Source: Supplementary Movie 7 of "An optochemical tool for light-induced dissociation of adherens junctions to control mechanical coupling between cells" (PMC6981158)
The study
The authors build a chemical switch for cell-cell adhesion. Human epidermoid carcinoma cells (A431) lacking α-catenin express a tailless E-cadherin with a Halo tag and a truncated α-catenin with a SNAP tag. The small molecule Ha-pl-BG is designed to link the two proteins and to be cut by 350-405 nm light.

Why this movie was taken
It is part of the tests of collective migration. Cells were grown to a confluent layer inside a silicone insert on glass and treated with Ha-pl-BG; the insert was then removed, leaving free glass beside the layer. Single panel, phase contrast, 10x objective, no fluorescent marker shown. The printed clock runs from -02:00 h to 02:00 h; methods give 5 min intervals, starting 1 h after insert removal. After the first 2 h, a central area, marked by a white square in a black frame, was scanned with a 405 nm laser. Cells outside it were not targeted. Scale bar 200 µm.

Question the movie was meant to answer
Does scanning part of the layer with 405 nm light alter how cells look or move there, compared with before and with the unscanned areas?

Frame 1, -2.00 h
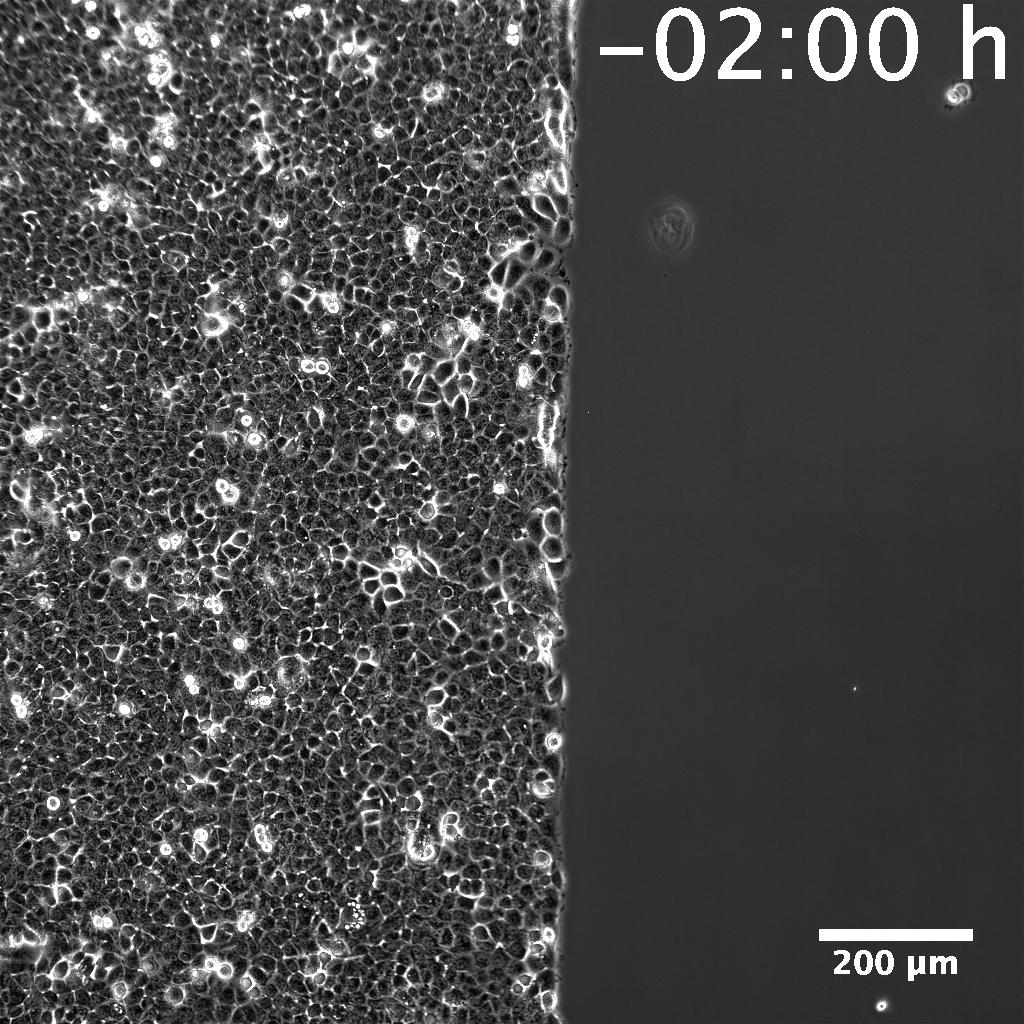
These A431 cells form an epithelial sheet whose adhesion depends on a synthetic bridge. Normally the E-cadherin tail binds β-catenin, which recruits α-catenin, and α-catenin couples the complex to actin, so neighbours can hold together and transmit pulling forces. Here the E-cadherin has no tail and the native α-catenin is missing. Ha-pl-BG should restore the connection by joining the Halo tag on cadherin to the SNAP tag on truncated α-catenin. Cutting the linker with 405 nm light should detach cadherin from actin while leaving its extracellular domains in place. The test is whether illuminated cells then lose cohesion or coordinated movement while their unlit neighbours do not.

About 1 h after insert removal, the sheet is confluent and densely packed, with small polygonal cells abutting one another, which fits working adhesion, although phase contrast cannot show whether the linker is bound. A few clusters have broader bright borders, probably taller or less tightly apposed cells, and scattered round, refractile cells are probably dividing or dying. The margin is still nearly as straight as the insert wall that shaped it, with only a thin rim and no leader-cell fingers, so advance onto the free glass has barely begun. A single frame cannot show movement, and this one precedes illumination, so it serves as the baseline.

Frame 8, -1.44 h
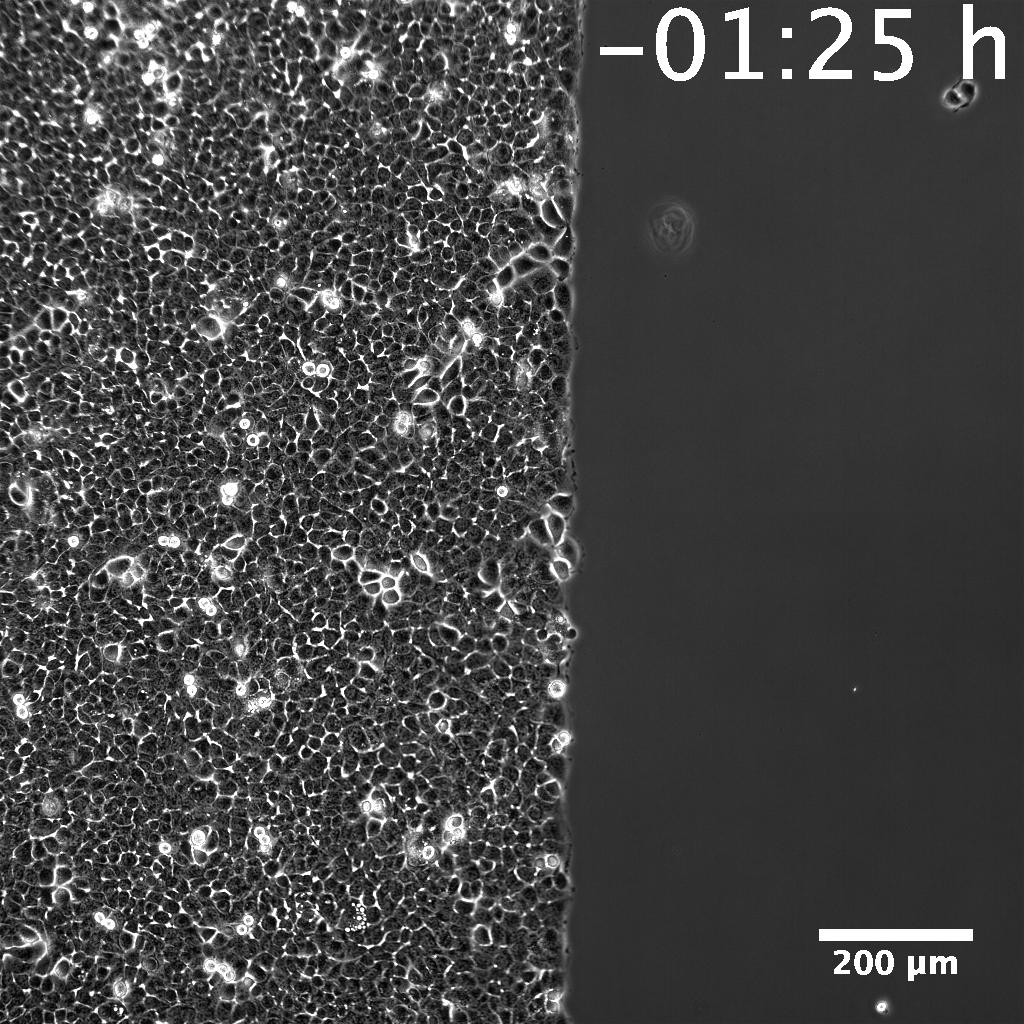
The sheet is starting to spread onto the free glass, and so far this is mostly the work of the margin cells. The front has advanced by roughly 4-10 µm, less than a cell diameter, with the smallest gain a little above the middle. It stays continuous, with no leader-cell fingers and no cells breaking away. Several elongated, bright-bordered cells along the upper margin have lost their thick halos, so they have probably flattened as lamellipodia pulled them outward, driven by Rac and Arp2/3 actin assembly as in other epithelial edges.

Deeper in the sheet, landmarks such as paired round cells barely move, so outward motion has not clearly spread inward. Some of the loose-looking clusters have tightened while others persist, which suggests local rearrangement of contacts. Borders and cell corners look brighter throughout, but a focus change could explain that. The intact front fits linked junctions but does not prove them, since free space alone can trigger spreading.

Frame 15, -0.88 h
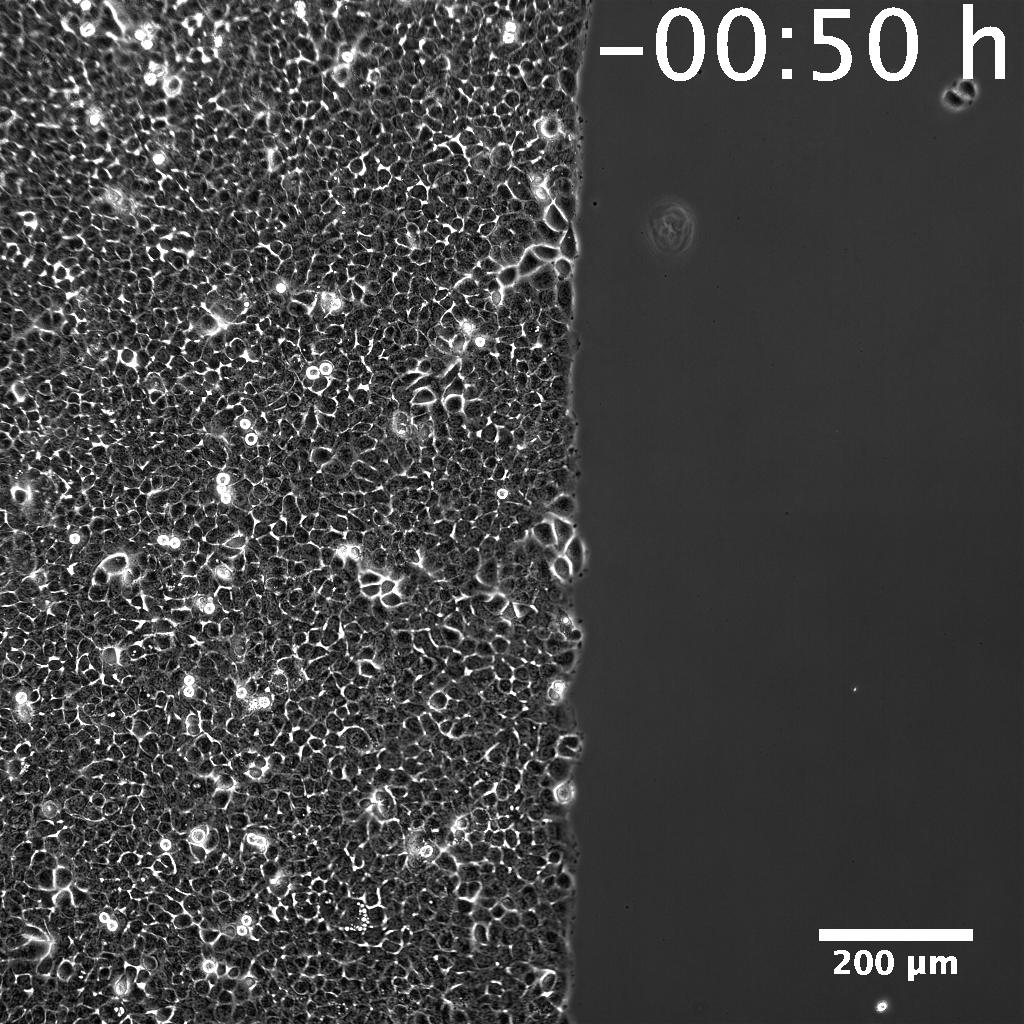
The sheet keeps spreading as one continuous front, still led by its margin cells. The edge has gained another 2-8 µm or so in 35 min, most along its middle and lower stretches and least in parts of its upper half, so the pace is similar to the previous interval or slightly slower, without fingers or escaping cells. Rounded, bright-bordered cells in the margin have moved out with it, so the outermost row is itself being displaced, rather than only extending thin lamellipodia. Deeper landmarks have shifted by only a few micrometres or not at all, though round cells lying on top would report movement of the layer beneath poorly.

Inside the layer, contacts keep remodelling. A bright-edged, diamond-shaped cell beside a loose cluster narrowed steadily to a slit and then disappeared, probably by flattening or being squeezed between its neighbours; the cluster itself persists. At the margin, a round cell became a bright doublet and then dimmed, which fits division followed by respreading. These changes precede illumination, so they are background behaviour that any light effect must exceed.

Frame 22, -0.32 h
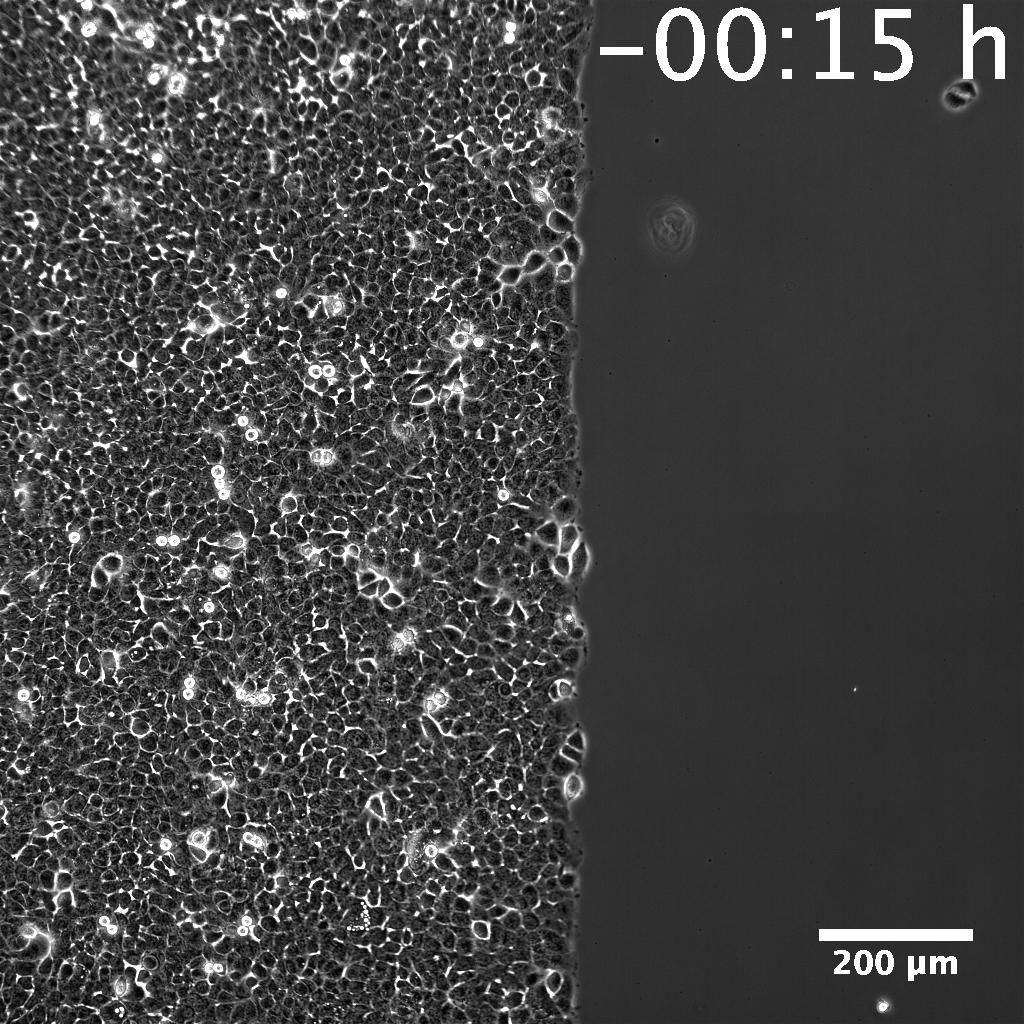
The sheet is still moving out slowly while cells inside it divide, and the layer stays closed around them. The margin has gained up to about 10 µm in 35 min, most clearly in its middle and lower stretches, where bright-bordered edge cells have moved outward with it; the upper part has advanced less. Deeper paired round cells and the persistent loose cluster hardly shift, so outward movement remains largely confined to the margin.

Two interior cells rounded up, brightened and became doublets within roughly 20-30 min, consistent with mitosis and cytokinesis. In other epithelia, actomyosin tension and osmotic swelling drive mitotic rounding while neighbours keep hold of the dividing cell. No gap opens here, which fits retained adhesion but does not prove linker engagement. A third cell turned bright and irregular late on, and could be dividing or dying.

Because scattered cells already round up without light, a photocleavage effect should be collective, confined to the scanned area and timed to the laser.

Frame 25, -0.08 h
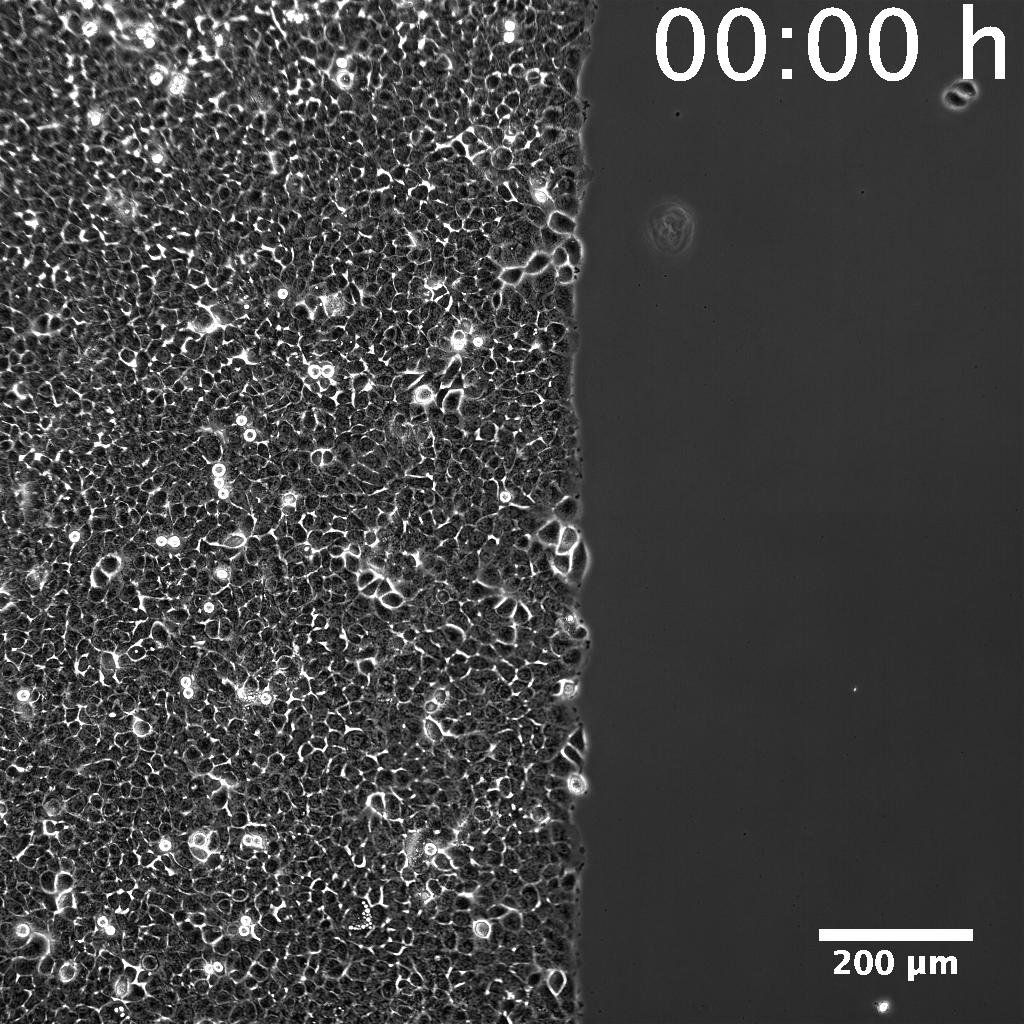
The sheet reaches the end of its dark baseline still closed, with cells inside it dividing and reintegrating. The printed clock reads 00:00 h and no scan square is shown, so nothing here can be credited to photocleavage. One of the interior doublets lost its halo within about 5 min and became two flatter cells separated by a bright line, so the daughters are probably respreading after cytokinesis as mitotic cortical tension relaxes. The bright, irregular cell nearer the margin also faded into the layer, which fits respreading, though it may instead have died or detached. Meanwhile a bright-edged polygonal cell rounded up and brightened, probably entering mitosis.

Borders also brightened and widened in a small fan of cells just behind the margin, so contacts can loosen locally without light. The front gained only a few micrometres at most in 15 min, and deeper landmarks stayed put. After scanning, loosening should therefore be broad and confined to the square to implicate the cut linker.

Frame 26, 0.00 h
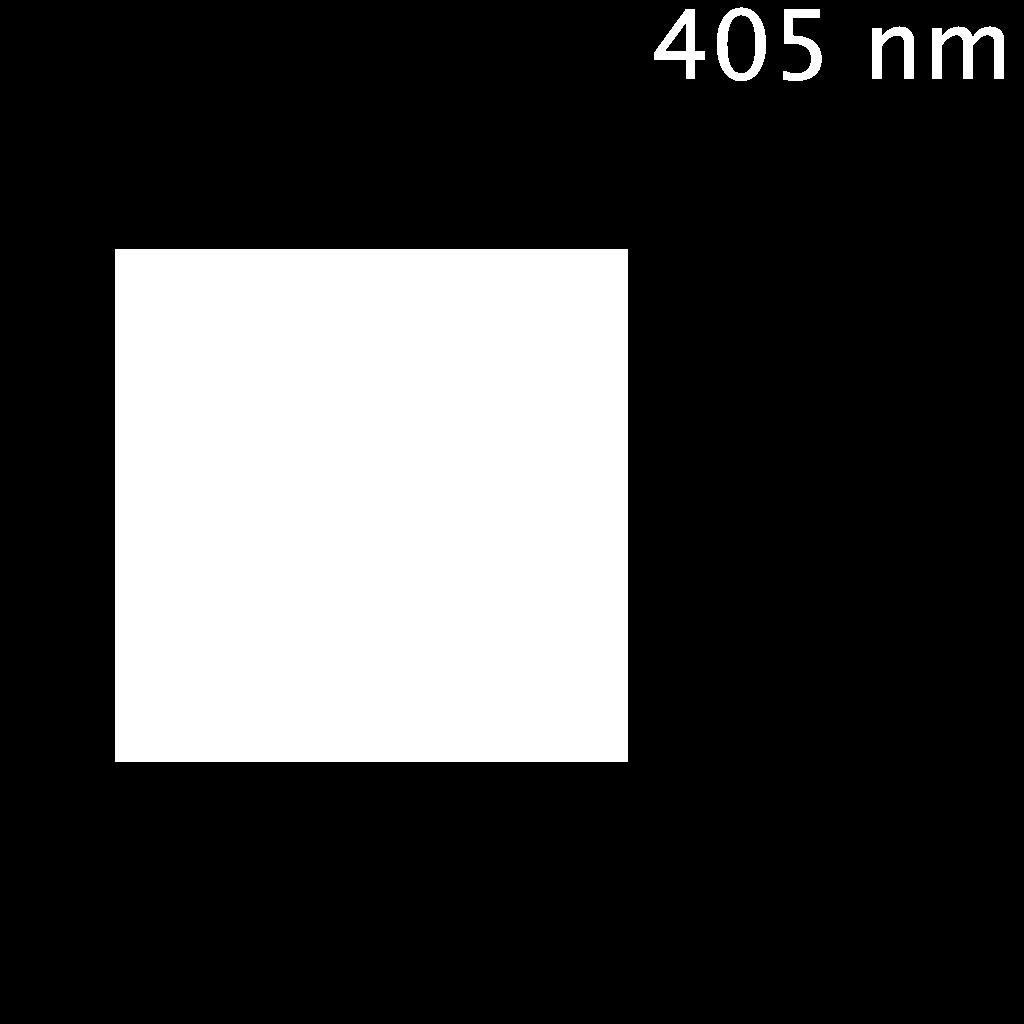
The central part of the sheet now receives 405 nm light, which should cut Ha-pl-BG and free the tailless E-cadherin from truncated α-catenin and actin. This frame is only a map of the scan and shows no cells, so neither cleavage nor any response can be seen yet. Photolysis itself should be quick, whereas loosening would depend on how soon cortical tension pulls the weakened contacts apart, probably over minutes.

The square is about 670 µm wide and reaches from deep in the sheet across the middle of the front onto a strip of bare glass. Lit cells therefore include both crowded interior cells and edge cells, with unlit margin above and below as internal controls. The persistent loose cluster and the fan behind the margin lie inside it, so their gaps predate the light. Because 405 nm can also stress cells, a response confined to the square would show a light effect but would not alone prove linker cleavage.

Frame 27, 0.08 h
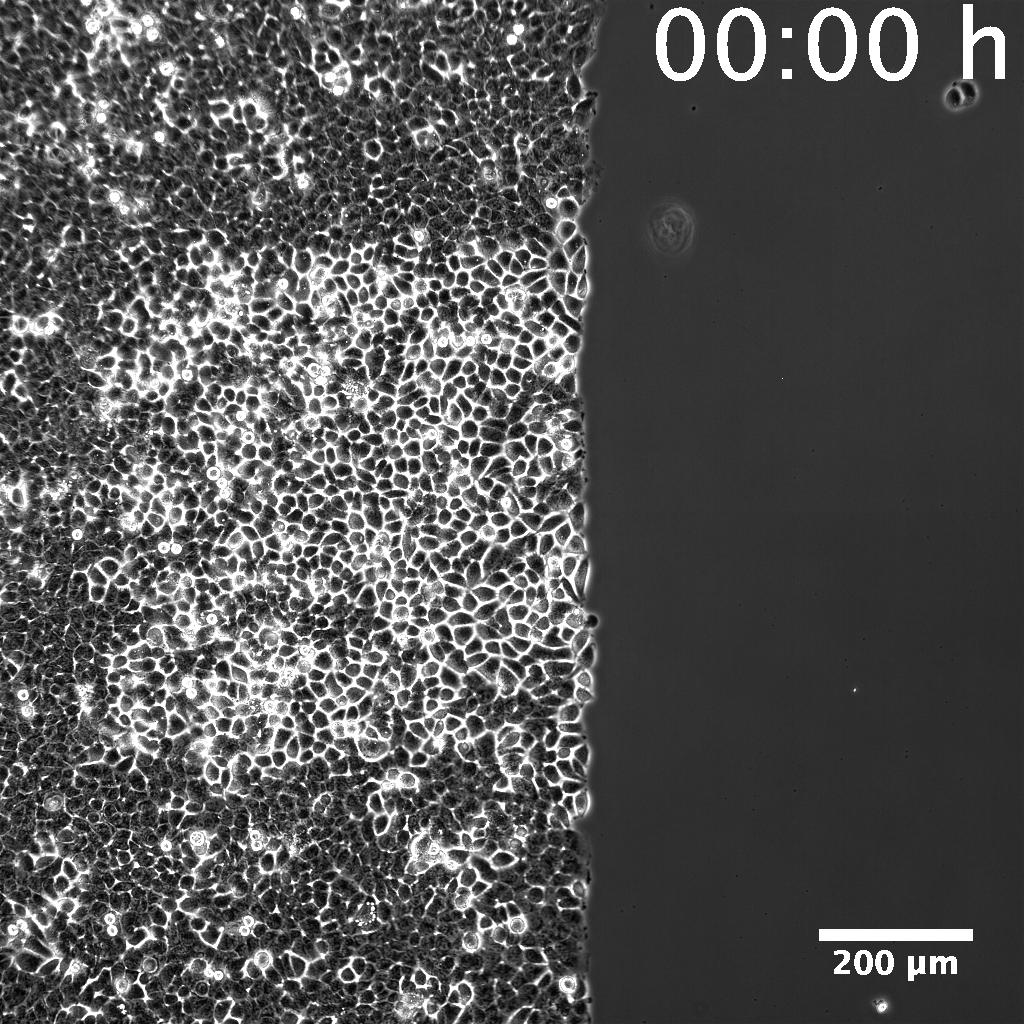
The lit cells have pulled apart from one another, as expected if cleaving Ha-pl-BG disconnects cadherin from actin. Bright, widened borders now outline nearly every cell across the square, and many bodies look smaller and rounder. This is the broad response the baseline lacked. Cortical actomyosin probably draws each cell inward and taller once cadherin no longer resists it, while attachment to the glass keeps the cells in place. The square's upper edge is sharp to about one cell, although margin cells up to roughly 70 µm above and below it are also outlined, perhaps from mechanical pull, scattered light or earlier looseness. Unlit sheet stays mostly compact, yet its loose clusters are already more numerous than just before the scan, especially below.

How fast this happened cannot be read here. The clock repeats 00:00 h, but the front, lit and unlit alike, has moved out by about 7-15 µm, roughly as far as in the preceding hour, and unlit cells have rearranged. More than 5 min therefore probably passed during the scan, perhaps an hour or more. The lit front already lay about 10 µm behind the unlit edge above before light, so it has not retracted.

Direct 405 nm stress cannot be excluded within this movie. In the same study, junctions made with a photostable linker survive 350 nm light, which favours cleavage.

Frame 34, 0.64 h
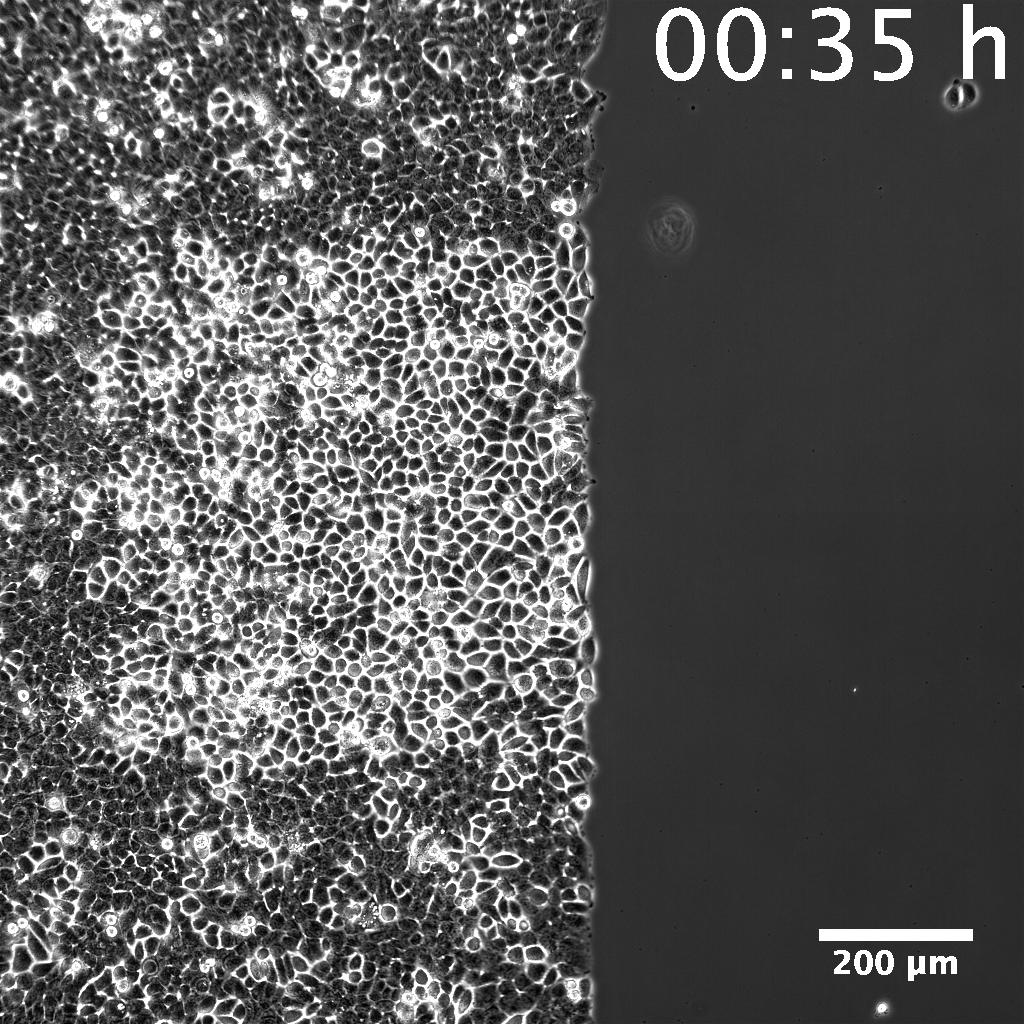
The lit cells stay uncoupled through these 35 min: widened bright borders still outline nearly every one. Most of the separation was present in the first image after the scan and has grown only modestly since, so the state is near a plateau. This fits linker cleavage, because Halo and SNAP tags bind their ligands covalently and the cut remnants should keep occupying both tags. Re-bridging would probably require newly made proteins and intact linker. Sustained light stress could look similar.

Some less separated patches deep in the square have opened further, perhaps as residual contacts yielded to cortical tension. The boundary with compact unlit cells barely moves, so loosening is not spreading as a wave, although loose clusters become somewhat more common outside it too.

Lit cells mostly keep their places and neighbours, but their small movements are less coordinated: lit cells about 60 µm apart now share less than half as much of their motion as before the scan. This is what weaker force transmission between neighbours would produce. In the unlit strips the change is smaller or inconsistent.

The lit front has gained about 1-6 µm, against about 2-10 µm for unlit edges, too small and variable a difference to establish slower migration. Two bright-bordered margin cells just above the square have rounded up, probably entering mitosis.

